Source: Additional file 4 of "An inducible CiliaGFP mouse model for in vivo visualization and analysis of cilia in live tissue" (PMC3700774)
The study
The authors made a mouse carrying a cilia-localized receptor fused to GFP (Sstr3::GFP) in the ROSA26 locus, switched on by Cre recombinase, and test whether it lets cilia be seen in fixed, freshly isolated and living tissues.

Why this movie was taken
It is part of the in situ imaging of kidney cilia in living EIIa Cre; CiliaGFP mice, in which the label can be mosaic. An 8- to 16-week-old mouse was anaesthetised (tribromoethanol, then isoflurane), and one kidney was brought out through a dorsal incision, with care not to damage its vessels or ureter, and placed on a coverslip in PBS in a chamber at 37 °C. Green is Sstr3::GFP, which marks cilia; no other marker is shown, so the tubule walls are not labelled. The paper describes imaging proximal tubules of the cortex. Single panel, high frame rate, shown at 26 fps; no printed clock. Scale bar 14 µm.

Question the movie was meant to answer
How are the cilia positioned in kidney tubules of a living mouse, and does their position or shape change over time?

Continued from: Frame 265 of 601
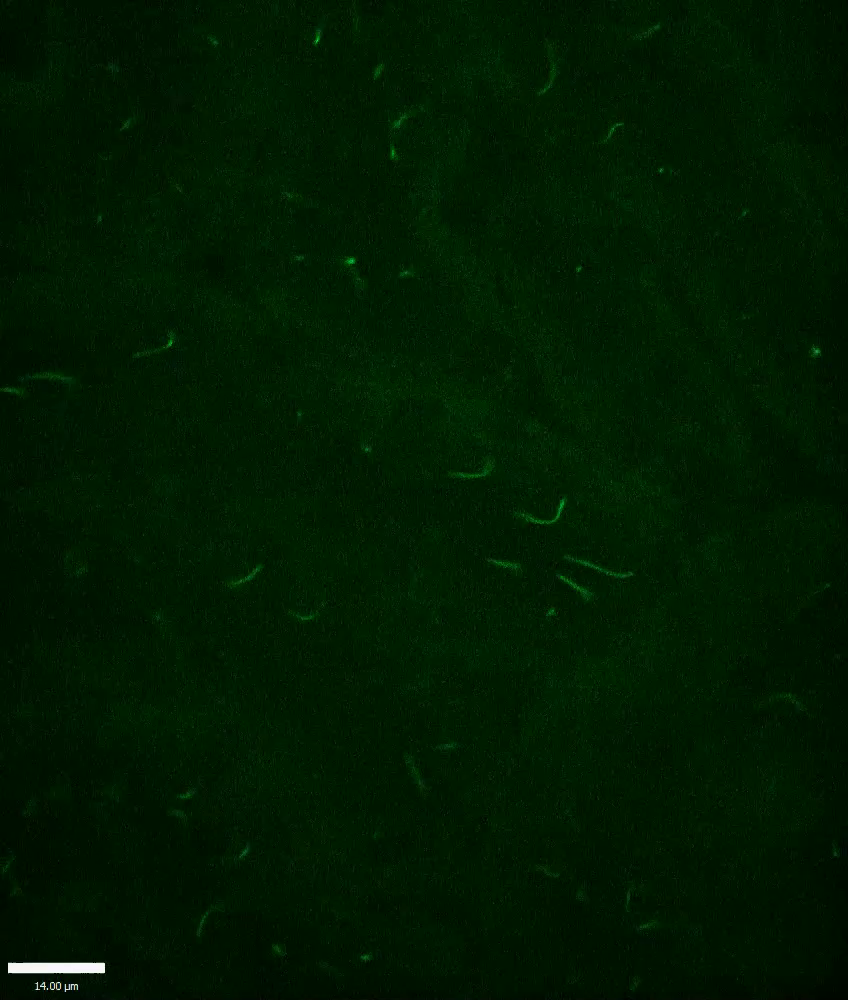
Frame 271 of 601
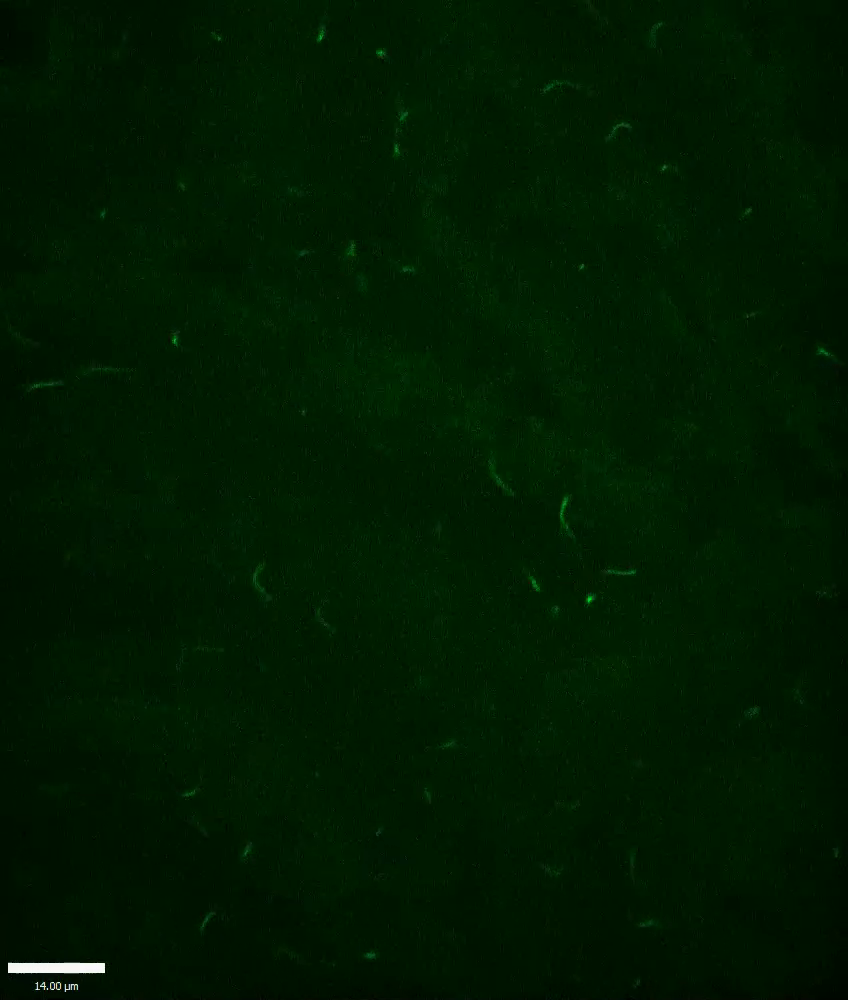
The cilia are driven back and forth three times across these six frames, returning to almost the same two shapes, so lumen fluid probably still oscillates around elastic shafts. The central pair leave their J shapes, regain them and leave again. In the more strongly bent one, the basal 2–3 µm holds its direction while the distal part swings past a right angle and curves the opposite way, supporting backflow over simple slackening. Below them, one cilium again foreshortens to a dot and its neighbour from 10 to about 4.5 µm, while the far pair reverse about fixed bases. The L-shaped cilium near that pair shrinks to a 2 µm dash, confirming a long shaft seen nearly end-on.

Point-like cilia shift about 0.6 µm with each phase, so one body movement probably shakes tissue and drives fluid. The repeat is still about four frames, or 0.16 seconds of playback, the same as at the start. Such a steady, fast rhythm favours the heartbeat over breathing if playback is real time, though each cycle is sampled by only a few frames.

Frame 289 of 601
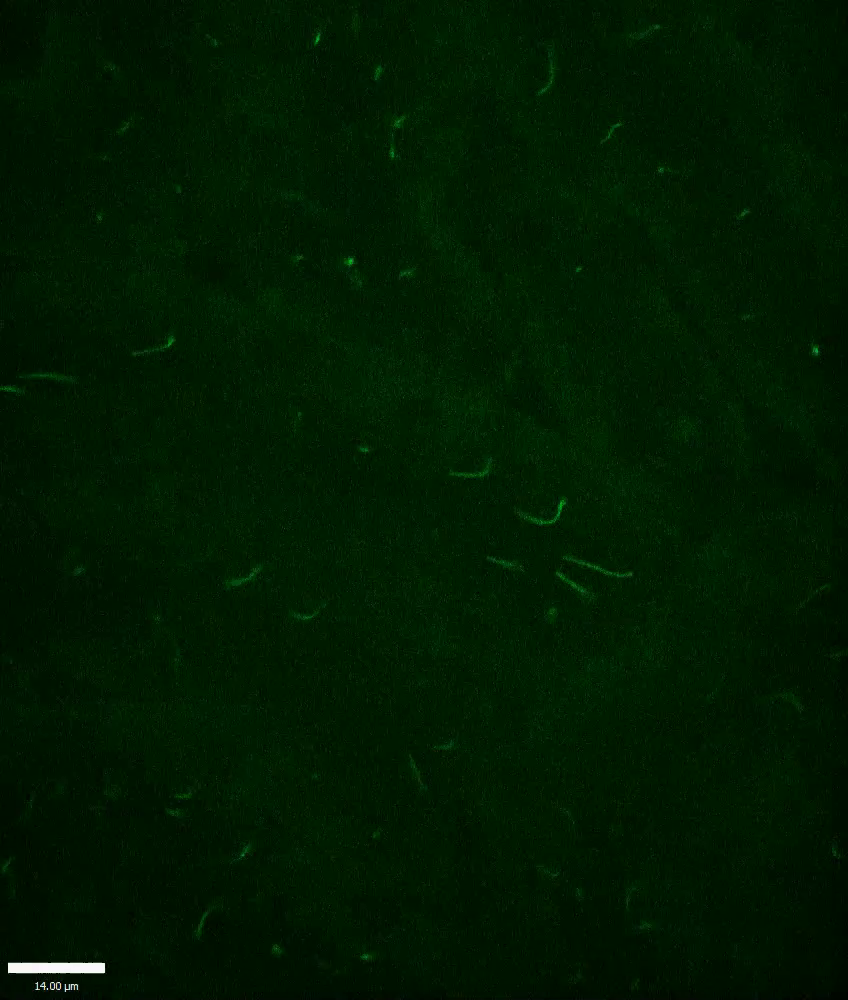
Lumen fluid probably delivers five pushes toward the J side here, each followed by a reversal except the last, which ends the interval. The central pair fold into J shapes and bow the opposite way in strict alternation over about 0.7 seconds of playback. Nothing suggests that the J is held from one cycle to the next.

The last deflection shown goes furthest. The more strongly bent cilium shows a longer distal segment with an upturned tip. Two cilia to one side, which look steeper and straighter in some of the earlier pushes, now lie flatter. A distant arched cilium swings about a quarter-turn and lies over at greater length, and the far pair lie reversed from their starting direction.

The push may vary in strength from beat to beat, but each cycle is caught in only a few frames, so the weaker-looking turns may be strokes seen before or after their peak. The widespread, simultaneous response supports a shared drag load, though a focal change could lengthen some shafts. Point-like cilia shift only about 0.6 µm.

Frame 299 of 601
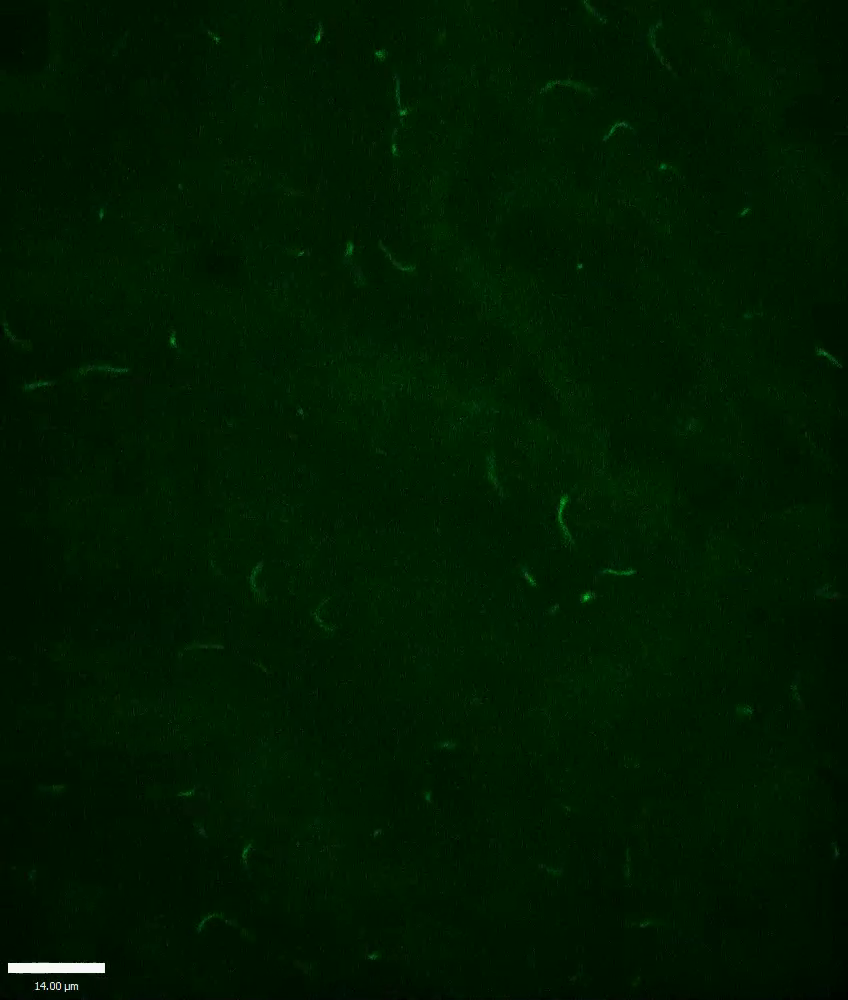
Lumen fluid probably keeps reversing, with loading that differs from cell to cell. The central pair leave their J shapes and regain them twice, then end in the straighter posture, all within about 0.4 seconds of playback. The returning J's reach less far: the distal part of the more strongly bent cilium projects about 5 µm rather than 7 µm. Peak drag may be weaker, although focus could hide the tip or the frames may miss the peak.

The far pair swing almost 180°, the longer one projecting about 8 µm either way, as expected if it is pushed almost equally in both directions. The cilia below the centre are lopsided: one falls from 10 to 5 µm and another to a dot, while a short dash above them opens into a 6 µm arch. Different resting tilts or a steady flow beneath the oscillation could explain this, so the movie cannot show how much filtrate moves onward. Point-like cilia shift only about 0.5 µm, again too little to cause these swings.

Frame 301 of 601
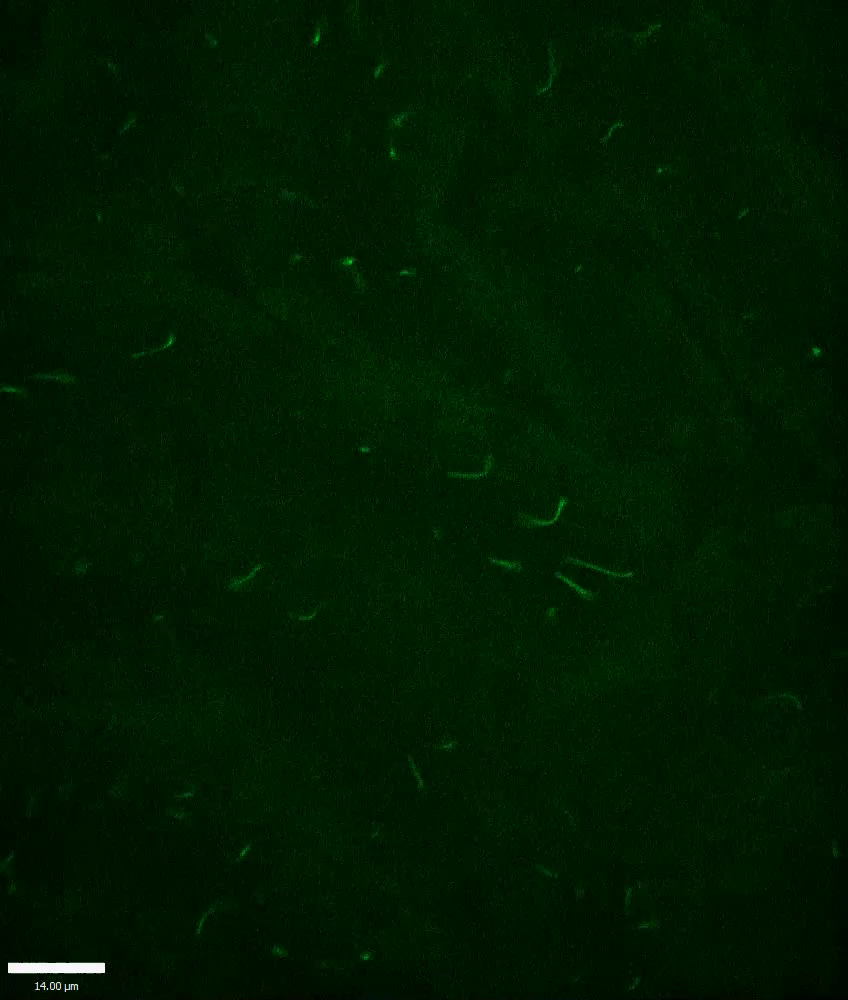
Lumen fluid probably reverses again and carries the cilia from the straighter posture back into full deflection within one frame; they still hold it in the next. The central pair fold into J shapes, while the far pair flip almost 180° about fixed bases. The cilium near the far pair reopens from a dash to a 6 µm L.

In the cluster below the centre, a dot becomes a 5–6 µm shaft and its neighbour doubles to about 9–10 µm. Another cilium beside them swings well past a right angle across its base. My "lopsided" reading therefore does not fit every cell there: if these cilia share a lumen, individual resting tilt or anchorage explains the difference better than a steady underlying flow.

Elsewhere an arched cilium turns about a quarter-turn and others shrink toward points, as expected for differently oriented cilia under one driver. Point-like cilia move only about 0.5 µm, so the tissue itself barely shifts.

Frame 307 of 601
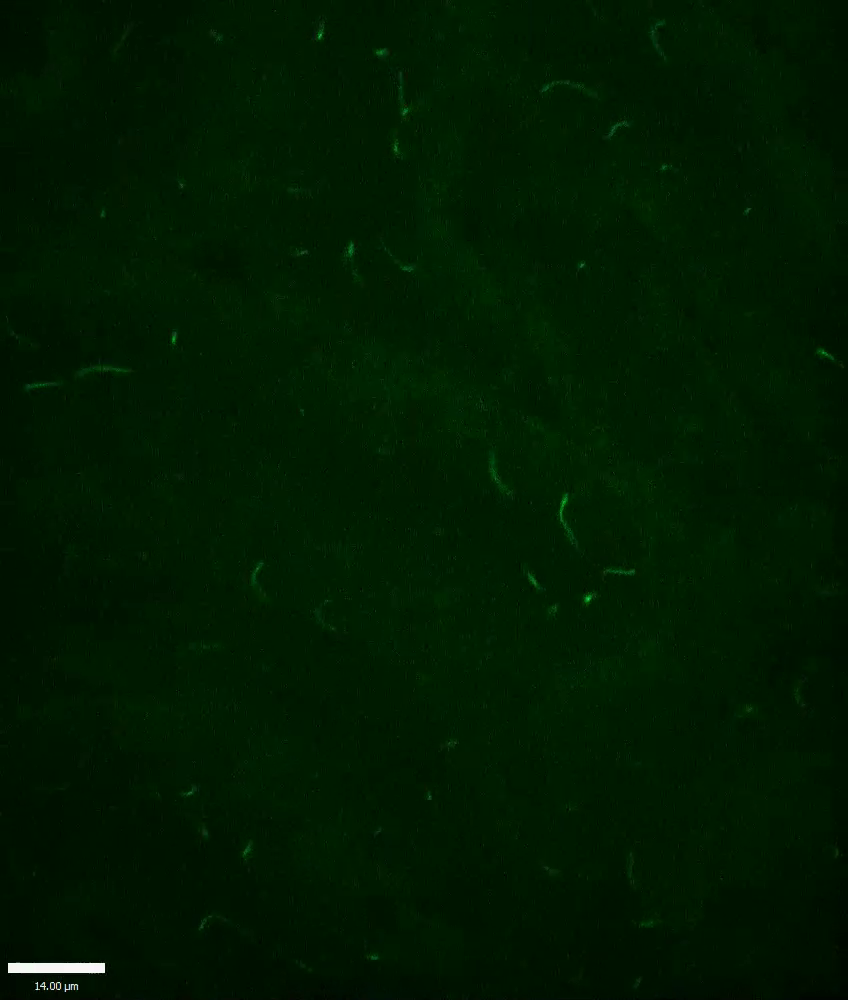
Lumen fluid probably reverses three times in this short interval, and the cilia return to nearly the same shapes each time, as expected of elastic shafts on fixed anchors. The central pair leave their J shapes, regain them within one frame, then end straighter again. The far pair swing almost 180°, the longer one now projecting about 7–8 µm.

The straighter phase is unlikely to be simple rest everywhere. As one cilium below the centre shrinks to a dot and its neighbour halves to about 4.5 µm, others are laid over: a dash in another part of the field opens into a curved 6 µm shaft, and a distant arch swings about a quarter-turn to project 8 µm. Two cilia beside the central pair become C-shaped, their bases leaning the old way while their tips trail the other. That fits anchorage opposing backflow, although unequal resting tilt could contribute. Point-like cilia move only about 0.3–1.1 µm, so tissue shift does not explain the swings.

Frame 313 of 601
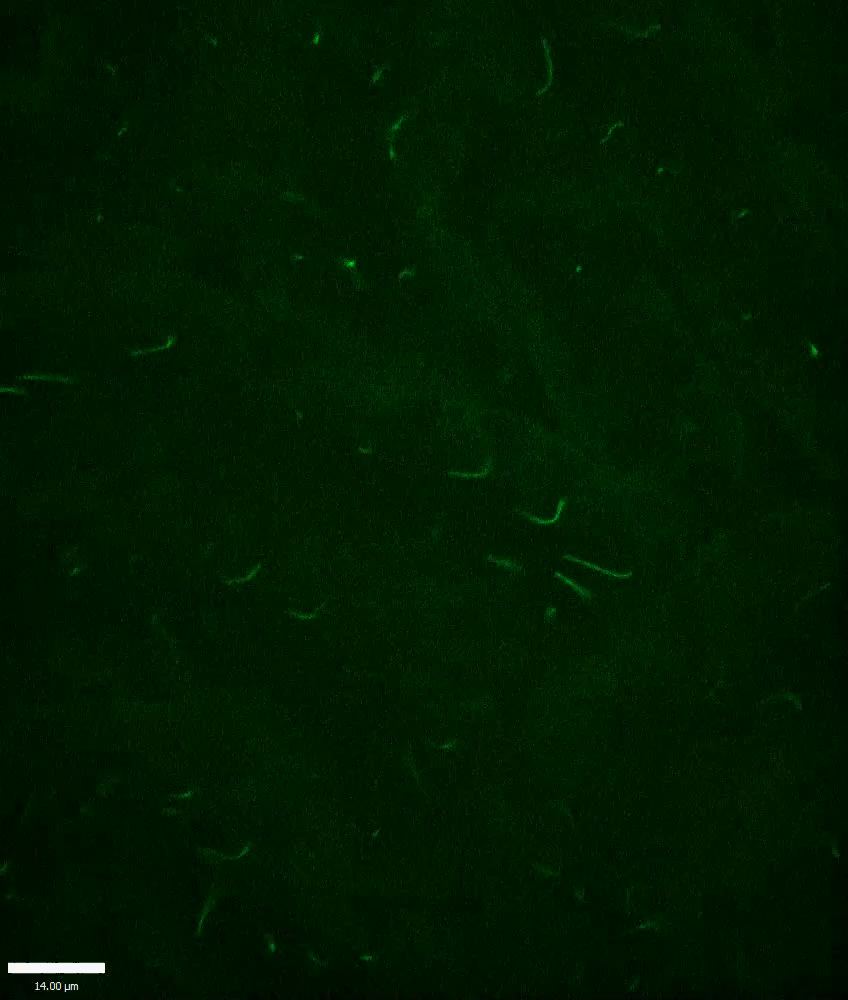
Lumen fluid probably reverses three more times. The cilia go into full deflection, return to the straighter posture, then fold over again within one frame and stay folded in the next. The central pair and the two C-shaped cilia beside them become hooks with their tips swept to one side. That C shape returned at the straighter phase, so it is probably a repeatable balance between drag and anchorage or resting tilt, not a momentary lag.

In full deflection, the reversed far pair, the reopened 6 µm L and the three cilia below the centre also point broadly toward that side. My first note saw no common direction, but many cilia share one when loaded, as expected in one lumen or roughly parallel tubules. Others differ: a distant 8 µm arch turns about a quarter-turn, while two shafts foreshorten to a dot and a short hook, probably tilting toward upright. Point-like cilia shift only 0.7–1 µm, too little to explain the swings.

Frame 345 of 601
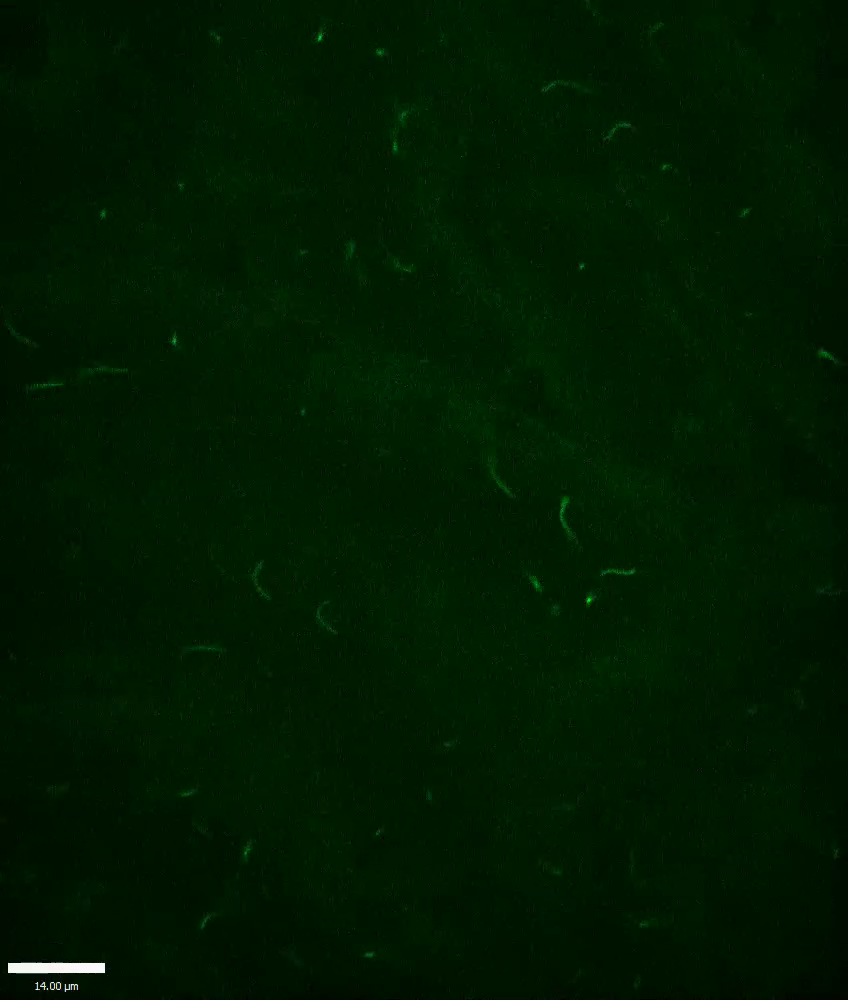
The cilia probably keep cycling at the same pace here, about eight times in 1.2 seconds of playback, and give the clearest view so far of the passage between their extremes. The central pair still reach full J shapes at first. They then appear for about half a second of playback mostly as steep stubs with faint, blurred or fanned tips, before partial J's return and they end bowed the opposite way. The C-shaped neighbours, the distant arched cilium and the far pair show the same order. This is what a steady swing looks like when successive frames happen to fall near the middle of each stroke. A real lull in the push could look similar, but the blurred tips point to shafts in motion.

In these mid-stroke views the basal few micrometres stay sharp while the distal part smears, so the base moves least, as anchorage would require. The cilia pass through a steep, nearly upright shape on the way over, and curving past it at the end again points to backflow. Point-like cilia shift only about 0.6 µm. Nothing here requires an irregular driver.

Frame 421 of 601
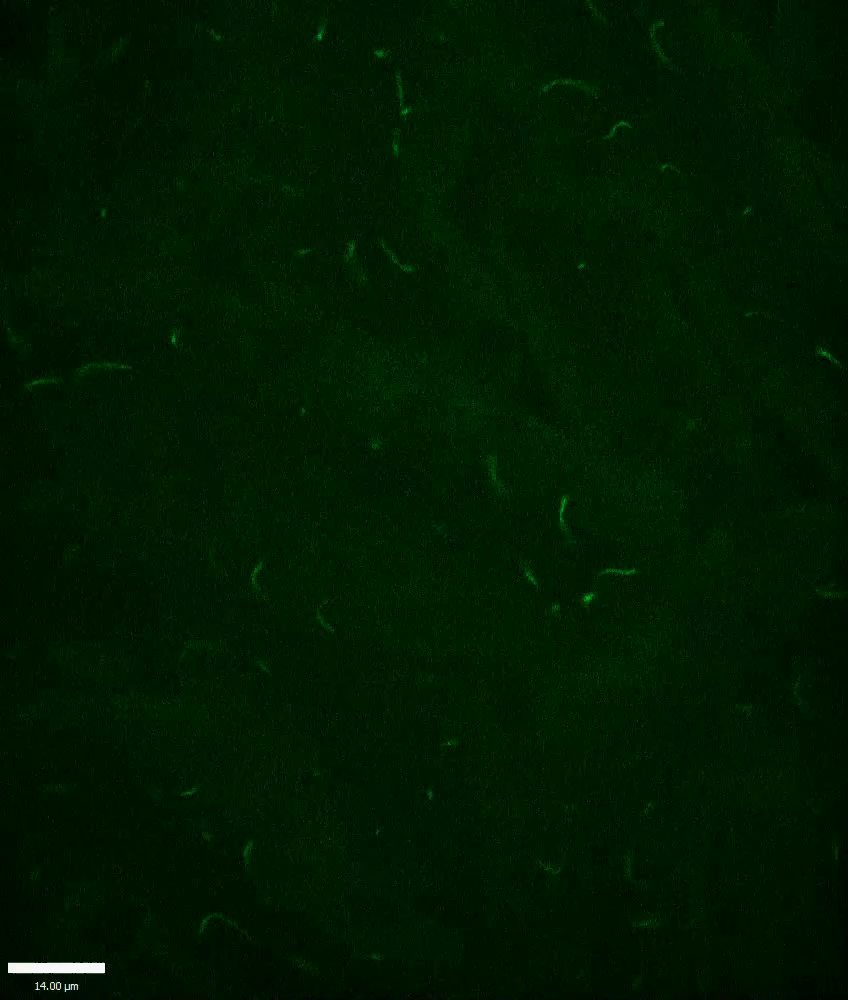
The cilia swing as regularly as before, through nearly twenty cycles in about three seconds of playback, and visit both ends about equally often. The central pair reach full J shapes again and again and bow to the opposite side between them, so neither posture is clearly favoured. Each time the J forms, the far pair lie reversed, the L-shaped cilium opens, and below the centre a dot becomes a 5–6 µm shaft beside one of about 9–10 µm, so the push is again widespread. Regular to-and-fro flow past elastic shafts fits this better than isolated surges separated by rest.

The cilia do not turn at exactly the same instant. The distant arched cilium, which probably lies in another tubule, turns slightly ahead of the central pair, by less than a tenth of a cycle. A pressure pulse reaching neighbouring tubules at slightly different moments, or different local stiffness, could explain this. The bowed posture varies a little in reach from view to view, as expected when only a few frames sample each stroke. The returning base positions still show no remodelling or loss of anchorage.

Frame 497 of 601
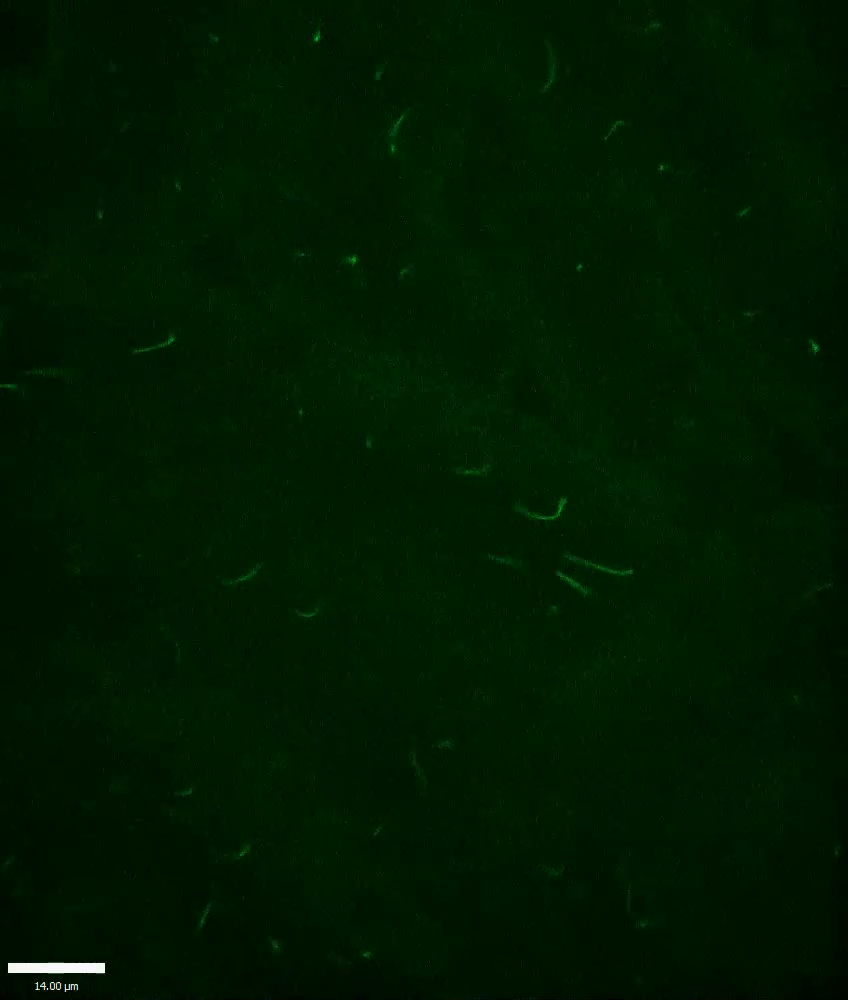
Lumen fluid probably keeps reversing through nearly twenty cycles in this interval of about three seconds of playback. Near the start the central pair are caught mostly in short, steep or partly bent shapes. After that they alternate cleanly between full J's and a bow to the opposite side, ending in the J. The J is not held: the bow intervenes between successive J's, so there is no sign of a lasting flow bias toward either side.

In each J phase a dot below them opens to nearly 6 µm and its neighbour reaches 10 µm, while the far pair lie reversed and the nearby L-shaped cilium opens. Small time differences persist. One of the far pair turns slightly before the central cilia, and the arched cilium in the distance leads them by less than a tenth of a cycle. Local drag, stiffness or the arrival of the pressure pulse could set these offsets. Point-like cilia shift by less than 1 µm, and bases keep their places, showing continued reversible bending without lost anchorage.

